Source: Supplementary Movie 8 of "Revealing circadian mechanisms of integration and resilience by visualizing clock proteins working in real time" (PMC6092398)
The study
The authors use high-speed atomic force microscopy (HS-AFM) to watch purified clock proteins of the cyanobacterium Synechococcus elongatus at the single-molecule level. KaiC forms a six-subunit ring with two tiers, CI (N-terminal) and CII (C-terminal). It hydrolyses ATP and is phosphorylated at S431 and T432 during the cycle.

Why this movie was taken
It belongs to a set showing KaiC alone, without KaiA, in 2 mM ATP, for different phosphorylation states and at 1 or 5 frames per second. This one shows KaiC-AA, a mutant mimicking KaiC unphosphorylated at both sites, with the CI side facing the probe; in the paper, this orientation is obtained on bare mica. There is one panel and no fluorescent label: in AFM images like this, colour represents surface height, brighter being higher. A title is overlaid at the start. Imaging is at 5 frames per second (0.2 s per frame), with a printed clock running from 0 to 31.6 s. Scale bar 3 nm.

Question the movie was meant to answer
How does the CI face of a KaiC-AA hexamer look over time in the presence of ATP, and does its shape or subunit arrangement change?

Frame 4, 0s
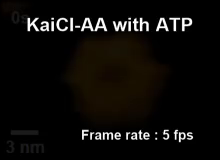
A single KaiC hexamer, the core of the cyanobacterial clock, lies on mica with its CI tier facing the probe. Six subunits stack two ATPase domains each into a double ring around a central channel. From other work, CI binds ATP at the interfaces between neighbouring subunits, which helps hold the hexamer together, and hydrolyses it very slowly; CI is also where KaiB eventually docks. CII carries S431 and T432, whose phosphorylation marks the time of day and, in the full clock, is promoted by KaiA. Here both sites are alanine, so CII cannot be phosphorylated there, and KaiA is absent. The experiment therefore asks whether the CI face of an "unphosphorylated" KaiC keeps its shape and subunit arrangement in 2 mM ATP. A KaiC-AA version with a tryptophan probe hydrolyses about 31 ATP per day (PMC5995851), and in KaiC-AA studied by native mass spectrometry the CI ring still held six unhydrolysed ATP (PMC6549140). Even if that rate is per subunit, fewer than one turnover per hexamer is expected in 31.6 s, so any movement would more likely reflect thermal flexibility than catalysis.

At the start the hexamer appears assembled: a closed, roughly six-cornered ring about 11 nm across surrounds a lower centre, consistent with the channel mouth. The title fade dims the height signal, so individual CI domains, and any asymmetry among them, cannot yet be judged.

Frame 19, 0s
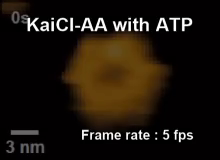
The hexamer has not changed: the clock still reads 0 s, and the rise in signal is the title fading, not KaiC gaining height. The same molecular snapshot can now be read better.

The six CI domains form a continuous rim with no open gap, about 12 nm by 10 nm, around a lower centre roughly 3 nm across. This fits a ring held closed by ATP at its subunit interfaces, although a single image cannot show that nucleotide is bound there. The domains merge into one another, probably because they pack tightly and the probe tip is too broad to trace the narrow grooves between them.

The rim is not perfectly even. One patch beside the channel mouth stands slightly higher, and two opposite corners project further. That could be a raised CI domain, a slight tilt on the mica or scan noise; only a feature that persists over later scans would point to real subunit asymmetry.

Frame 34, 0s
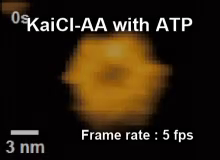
The KaiC-AA hexamer has still not moved on: the clock stays at 0 s, so this is the same scan with the title fade nearly over. The raised patch beside the channel mouth and the closed rim therefore look the same because no molecular time has passed, which says nothing yet about whether the CI ring is stable.

The clearer image does help with the asymmetry. The two opposite projections end in abrupt steps parallel to the scan lines. Real corners of a six-cornered ring would look like this when sampled by coarse lines, and so would brief probe or molecule jitter, so one scan cannot decide between them. The rim also falls away more gradually on the side opposite the raised patch. That pattern would fit a hexamer tilted slightly on the mica, with its CI domains in equivalent conformations, although one genuinely raised domain remains possible. A tilt should persist across later scans, whereas thermal motion of a single domain should come and go.

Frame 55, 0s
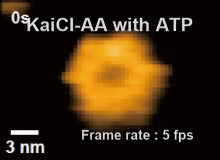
The KaiC-AA hexamer shows no change here: the clock still reads 0 s, so this is the same scan at nearly full brightness, and it cannot yet test whether the CI ring is stable.

What can now be read better is the channel mouth. The CI domains enclose a depression of roughly 3 by 2 nm whose floor looks intermediate in height, clearly above the surrounding mica. The channel is probably not plugged. In crystal structures of KaiC the channel is narrow and runs through both tiers, and a probe tip of similar width would stop near its entrance. The depth and slightly elongated outline of the pit are therefore weak evidence for any opening or closing of the ring. More useful tests in later scans will be whether the rim stays closed and whether the higher patch keeps its place among the subunits.

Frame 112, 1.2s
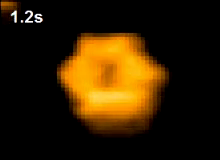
The KaiC-AA hexamer holds its ring through the first 1.2 s of real molecular time: every scan shows a closed CI rim around a clear central mouth, with no gap, lost subunit or clear rotation. This suggests that the CI interfaces stay intact, probably with ATP bound.

The highest part of the rim does not stay with one CI domain. It starts opposite the sloping edge, appears across the channel at 0.2 s, is high on both sides at 0.4 s, and lies toward the sloping edge at 0.8 to 1.2 s. A fixed raised subunit is therefore not yet supported, and hydrolysis is far too slow to drive such switching. Small thermal movements or scan-line noise are more likely, especially as the ridge at 1.2 s runs along the scan lines. The mouth's changing outline is equally weak evidence for gating.

The two opposite projections recur in every scan, so they are probably real corners of the hexamer. The sloping edge also persists, consistent with slight tilt or tip shape.

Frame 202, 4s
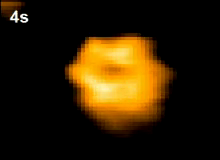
The KaiC-AA hexamer stays assembled through 4 s. In every scan the six CI domains form a closed rim around a visible central mouth, and the corners keep their places, so no subunit has left and the ring has not clearly rotated. The whole outline wavers sideways by up to about 0.9 nm from one scan to the next. The visible edge of the neighbouring particle does not follow these shifts, so they could be jitter of KaiC on mica or of the probe.

The crest of the rim keeps changing. It lies mainly across the mouth at 1.6 s, mostly on the sloping-edge side from 2 to 3.8 s, and stands high on both sides at 4 s. At 3.4 s it is replaced for one scan by a compact high patch beside the opposite corner nearer the neighbouring particle, possibly a CI surface segment standing up. The mouth looks broad at 3.6 s and slit-like along the scan lines at 4 s, but it remains clearly lower than the rim, so this is not closure. Thermal motion of CI surface loops or probe noise is probably enough to explain these changes.

I suggested tilt for the sloping edge, but the rim is often highest on that side, so probe shape now seems likelier.

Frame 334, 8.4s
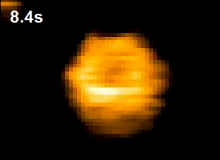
The KaiC-AA hexamer remains assembled through 8.4 s, but its channel mouth now changes. Until 5.2 s the mouth is clear in every scan; from 5.4 s its floor rises toward the rim and it is usually shallow. It is hard to find at 5.6 s, almost level with the rim at 6.2 and 6.4 s, somewhat clearer at 7 to 7.2 s, shallow again at 7.4 to 8 s and clear at 8.4 s.

If the CI domains had closed inward over the channel, the outer ring would probably have changed too, yet its six-cornered outline keeps its size and the corners do not rotate. More likely, mobile surface segments near the mouth, or a probe that fails to dip into a narrow pore, hide it for seconds rather than for single scans.

The crest lies on the sloping-edge side in nearly every scan, usually between that edge and the corner nearer the neighbouring particle. Compact patches beside that corner are strong at 6.2 s. A lasting bias from tilt, tip shape or slight subunit asymmetry is possible. It is not absolute, since the opposite side is also high at 5 s. The sharp ridge at 8.4 s follows the scan lines and is probably jitter.

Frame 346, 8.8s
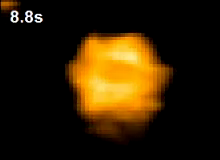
The KaiC-AA hexamer stays closed and six-cornered through 8.8 s, while the height of its CI face rearranges from one 0.2 s scan to the next. The sharp ridge of 8.4 s is gone at 8.6 s, leaving a broader, lower crest on the sloping-edge side, which supports reading its sharpness as jitter.

At 8.6 s a compact knob about 2 nm wide stands beside the corner nearer the neighbouring particle, where a weaker high patch lay at 8.4 s, and it has faded by 8.8 s. High patches stood at about the same place at 3.4 and 6.2 s. Its recurrence there, across several scan lines, favours a flexible part of the CI surface that stands up briefly, though a loose molecule or a repeated probe disturbance could look the same.

At 8.8 s the rim is high on both sides of a shallow mouth, so the crest's preference for the sloping-edge side is not fixed in every scan. With the corners unchanged, local surface motion or noise fits better than CI domains rearranging.

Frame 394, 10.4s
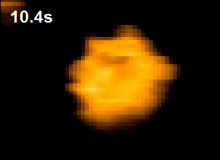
The KaiC-AA hexamer stays assembled to 10.4 s, but its outline, steady until now, is distorted in the last scan. Through 10.2 s the two opposite corners hold their places. The mouth is shallow in every scan from 8.8 to 10.2 s; at 10 s a nearly continuous CI rim encircles it, broad and rounded but not deep. Its reappearance after the streaky scan at 9.6 s supports the idea that the mouth is hidden at times rather than closed.

The crest lies on the sloping-edge side at 9.4 s, mainly across the mouth at 10 s, and back on the sloping-edge side at 10.2 s. The bias toward that side is therefore a preference with brief exceptions, not one fixed height.

At 10.4 s a corner bulges about 1 nm opposite the sloping edge, a step appears beside one opposite corner, and the low area becomes a slit shifted away from the sloping edge. A CI domain swinging outward could do this, but the abrupt steps along scan lines make it likelier that the whole hexamer shifted or rocked on mica mid-scan. Recovery in the next scans would favour a transient disturbance over lasting subunit rearrangement.

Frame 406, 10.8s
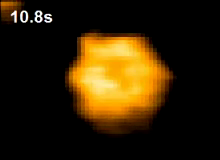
The KaiC-AA hexamer recovers its six-cornered outline within 0.4 s, so the distortion at 10.4 s was not a lasting rearrangement of CI domains. At 10.6 s the bulge opposite the sloping edge is smaller and the mouth is broad and more central again; by 10.8 s the bulge is gone and the step beside one opposite corner has smoothed out. The whole outline also jumps about 1 nm sideways at 10.6 s and back at 10.8 s. Recovery alone cannot exclude a CI domain swinging out and back, but with this joint shift and abrupt steps along scan lines, a brief rocking of the whole molecule on mica remains likelier.

The CI face is still uneven. At 10.8 s it stands higher overall, with one crest opposite the sloping edge and a high patch reaching toward the mouth from the corner nearer the neighbouring particle, close to where the 8.6 s knob stood. The mouth now looks shallow and narrow. Mobile CI surface segments could partly cover it, though a change in probe contact could also raise the apparent height. The closed rim gives no sign of CI interfaces opening.

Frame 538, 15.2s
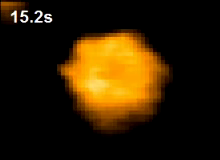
The KaiC-AA hexamer stays assembled and does not visibly rotate through 15.2 s, but the high patch between the sloping edge and the corner nearer the neighbouring particle grows into the tallest feature seen so far. It strengthens at 11 s, reaches the top of the height scale at 11.2 s, is gone at 11.4 s, and peaks again at 12 s. It is weak at 11.6 s, strong at 12.4 s, and part of a broad crest at 14.6 s. The sloping-edge side is the higher one in about nine of ten scans here, so one CI domain or surface segment may tend to sit higher for seconds. A small tilt of the whole hexamer would also fit the lasting bias; a loosely bound molecule or probe disturbance could produce the brief peaks.

At 12.4 s a shallow groove runs from the mouth toward that same corner, as an opening CI interface might, but its floor stays well above the mica, it follows scan lines and it is gone by 13.2 s. The mouth is nearly level in most scans but reopens clearly for one scan at 13.4 s, so there is no lasting closure.

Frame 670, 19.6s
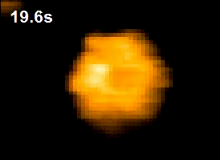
The KaiC-AA hexamer remains a closed ring through 19.6 s, and its channel mouth comes back into sustained view for the first time since 5.2 s. The mouth is shallow at 16 s and broken up by streaks at 16.8 s, then clear in every scan from 17 to 19.2 s, about as deep as in the opening seconds, before turning shallow and off-centre at 19.4 to 19.6 s. The outline keeps its size to within a few tenths of a nanometre, so the CI ring probably did not dilate; the mouth floor drops while the rim height hardly changes. Mobile CI segments may have cleared the entrance for about two seconds, but a change in probe contact could also let the tip reach deeper.

From 15.4 to 17.8 s the crest lies mainly opposite the sloping edge, then it returns to the sloping-edge side, so the CI region I suggested was raised for seconds is not steadily high. At 19.6 s a knob about 2 nm wide stands between the mouth and the corner nearer the neighbouring particle, where earlier knobs stood. It may be a surface segment standing up, although its abrupt edge along a scan line also allows a probe disturbance.

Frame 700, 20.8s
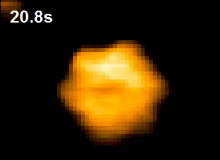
The KaiC-AA hexamer stays assembled through 20.8 s, but in the last scan the whole molecule sits about 1 nm away, toward its sloping edge. Most of the outline moves together and stays roughly six-cornered, so this looks like a hexamer shifting or rocking on mica rather than one CI domain swinging out. The neighbouring particle's visible edge does not clearly follow by the same amount, although drift cannot be excluded.

The knob of 19.6 s is gone by 19.8 s, when only a smaller high spot stands nearer the sloping edge, and that too fades by 20 s, so neither marks a stable CI conformation. The crest lies mainly opposite the sloping edge until 20.2 s, switches to the sloping-edge side at 20.4 s, and returns strongly opposite at 20.8 s. The mouth stays shallow and ends as a slit along the scan lines. With no open interface visible, small thermal motions or changing probe contact still explain this better than ordered subunit rearrangement.

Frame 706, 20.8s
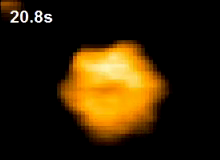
The KaiC-AA hexamer shows no change because no molecular time has passed: the clock still reads 20.8 s and the height map is the same scan shown again. The displaced outline, the strong crest opposite the sloping edge and the slit-like mouth therefore still rest on one 0.2 s snapshot, and their reappearance here does not show that they last. Whether the hexamer has settled at a new place on mica or only rocked briefly, and whether the raised CI domains stay high, can be judged only from the next scan. Within this one, the CI rim is closed and the floor of the slit stays well above the mica, so nothing suggests an opened subunit interface.

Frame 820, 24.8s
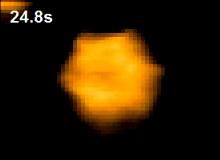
The KaiC-AA hexamer stays closed through 24.8 s, and its displacement at 20.8 s lasts only one scan: by 21 s it has moved back more than 1 nm, away from the sloping edge. It shifts nearly 1 nm further that way at 22.8 s and returns by 23 to 23.2 s. The corners move together, so this is whole-molecule rocking or drift; the neighbour's edge fades and regrows over the second excursion, favouring drift there.

The crest is high toward the sloping edge at 21.4 and 21.8 s, and the mouth shows clearly for one scan at 22 s. At 22.2 s the CI domains form one of their most even rims, around a broad, shallow mouth. A compact high patch then stands between the mouth and the corner nearer the neighbouring particle at 22.6 and 22.8 s, weakens at 23 and 23.2 s, and is strong again at 23.4 and 23.6 s. Two runs of two scans make pure line noise unlikely: a CI domain or surface segment may rise for a few tenths of a second at a time, although a loosely bound molecule could look similar. It is gone by 23.8 s, and the face is nearly level at 24.6 to 24.8 s. The ring therefore recovers without lasting subunit rearrangement.

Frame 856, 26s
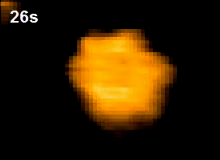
The KaiC-AA hexamer stays closed through 26 s, and briefly shows its CI tier as a ring of separate high points. The mouth is clear at 25 s, and at 25.2 s about four higher patches surround it. They are probably individual CI domains or their surface segments, but too few and too uneven to count six subunits.

At 25.4 s the crest forms an arc opposite the sloping edge. By 25.6 s the mouth is shallow and a compact peak stands beside it on the side of the corner farther from the neighbouring particle, unlike the earlier patches. By 26 s that peak is gone, the mouth is nearly level with the rim, and the strongest crest lies toward the sloping edge as a band along the scan lines. Brief surface motion or changing probe contact explains this better than ordered switching between subunits.

The outline also shifts about 0.7 nm toward the sloping edge between 25.2 and 25.6 s, with more of the neighbour in view, as common drift would give. The later sideways shift of about 0.6 nm is no larger than the usual scan-to-scan jitter, so it says little about KaiC sliding on mica.

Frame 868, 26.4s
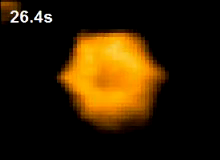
The KaiC-AA hexamer recovers one of its most regular shapes within 0.4 s, so its uneven edges and nearly level face at 26 s were transient. By 26.2 s the whole outline has moved back almost 1 nm sideways, and it keeps that position at 26.4 s with both opposite corners sharp. Sideways steps of this size have occurred repeatedly since the start. The neighbour's edge, which is itself unsteady, does not track them, so rocking or sliding of KaiC cannot be told from jitter of the scan.

The CI face clears more gradually. At 26.2 s the strong band toward the sloping edge is gone, but a small peak stands between the mouth and the corner nearer the neighbouring particle, beside a shallow, broken mouth. By 26.4 s that peak is gone and the mouth is broad, deeper toward the same corner, inside a closed rim whose crest lies opposite the sloping edge. A mobile CI surface segment may have partly covered the entrance, though steadier probe contact could also expose it. Either way, the CI interfaces show no opening.

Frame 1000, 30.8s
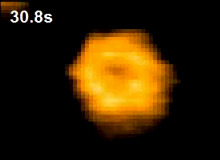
The KaiC-AA hexamer stays closed through 30.8 s and again keeps its channel mouth visible for seconds. At 27 s the mouth is nearly level with the rim and the outline is about 1 nm shorter opposite the sloping edge. The neighbour's edge extends further into view, so drift during the scan explains this better than ring contraction.

The mouth is clear from 27.4 s and stays so in nearly every scan to 30.8 s, shallower only at 28.6 and 30.2 s. This outlasts the run at 17 to 19.2 s but not the opening 5 s. It is deep and compact at 29.2 and 30 s while the outline keeps its size. The CI ring therefore probably did not dilate; mobile segments may have cleared the entrance, or the probe reached in better. The crest still moves, from both sides of the mouth at 28.4 s to mainly the sloping-edge side at 29.2 s.

At 30.8 s about five high patches encircle a narrower mouth, probably CI domains, though not a reliable count of six. The outline has moved about 1.4 nm sideways since 30.4 s, a large step, but the neighbour's edge is too unsteady to show whether KaiC or the scan moved.

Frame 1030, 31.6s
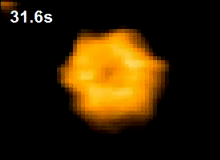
The KaiC-AA hexamer ends the movie as it began, a closed, six-cornered CI ring with a visible mouth, and with its face still fluctuating between scans. The mouth is compact and deep at 31 s, broad at 31.2 s, then smaller but still clear at 31.4 and 31.6 s. Meanwhile the crest jumps from the sloping-edge side to the opposite side at 31.4 s, then breaks into patches around the mouth. There is no orderly path around the ring, so mobile CI surface segments or varying probe contact fit better than ATP-driven subunit switching. Over the whole movie the height pattern partly carries over between scans for about a second, so it is not all single-scan noise.

The recess opposite the sloping edge, present between two corners in nearly every scan, is probably a groove between neighbouring CI domains; it does not reach the mouth, so it gives no sign of an opened interface. The outline steps sideways by 0.6 to 0.8 nm between these scans, the same jitter as before.

Over 31.6 s, then, this unphosphorylated mimic shows no subunit loss, clear ring rotation or lasting CI rearrangement; its six corners keep their directions to within a few degrees. ATP probably helps hold it closed, but this movie has no ATP-free comparison.

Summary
KaiC forms a two-tiered hexamer. From other work, ATP at the interfaces between CI domains helps hold the ring together and is hydrolysed so slowly that fewer than one turnover per hexamer is expected in 31.6 s. KaiC-AA cannot be phosphorylated at S431 or T432.

Its CI tier stays a closed, six-cornered ring from 0 to 31.6 s, with no subunit loss and no rotation beyond a few degrees. Two things vary on its face. The channel mouth is clear at 0-5.2 s, mostly shallow or nearly level at 5.4-16.8 s, clear at 17-19.2 s, mostly shallow at 19.4-27.2 s and mostly clear from 27.4 s, while the outline keeps its size. The crest moves between scans, but the sloping-edge side is the higher one in about three quarters of them. Compact peaks come and go beside one corner, strongest at 11.2 and 12 s. A distorted outline at 10.4 s recovers by 10.8 s. Whole-molecule shifts of about 1 nm recur throughout and reflect jitter, rocking or drift. Mobile CI surface segments or changing probe contact probably explain the changes, rather than ATP-driven subunit switching.

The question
Partly answered. The CI face looks like a closed ring around a central mouth, and its overall shape and corner arrangement do not change lastingly over 31.6 s. The average outline has six corners in the same directions in each third of the movie, and recovery between 10.4 and 10.8 s shows that the distortion is transient. Local relief does change, often within 0.2 s (8.4-8.8 s, 31.2-31.4 s), though part of the pattern persists for about a second. The movie cannot separate small CI domain motions from surface loops, tilt or probe effects, because six separate high points are never resolved reliably in one scan. It follows one molecule, without an ATP-free or phosphomimic comparison, so it cannot assign stability to ATP or to the unphosphorylated state.

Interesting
First, the channel mouth switches between clear and shallow for seconds at a time, without visible ring dilation and with little change in rim height. Mobile CI segments might cover and uncover it. Confidence is high that visibility changes in long runs, but low about the cause, since probe contact could do the same. Comparing lower tapping force, sharper tips and a crosslinked ring would test this.

Second, a compact high patch keeps returning beside the corner nearer the neighbouring particle (3.4, 6.2, 8.6, 11-11.2, 12, 19.6, 22.6-22.8 and 23.4-23.6 s) and is never comparably strong at the opposite corner. It could be a flexible CI segment, perhaps near where KaiB docks, a loose molecule, or a probe effect. Confidence is moderate that it is real, and low for its identity. Loop deletions, KaiB addition and averaging many molecules could identify it.

Third, the crest favours one side of the ring, toward the sloping edge, throughout the movie. This suggests a lasting departure from sixfold symmetry in height, although the six corners differ in reach by less than about 0.5 nm. Confidence is high that the bias persists, but low that subunits differ, because tilt, tip shape or mica contact could produce it. Rotating the scan direction, changing tips and comparing many hexamers would separate these causes.

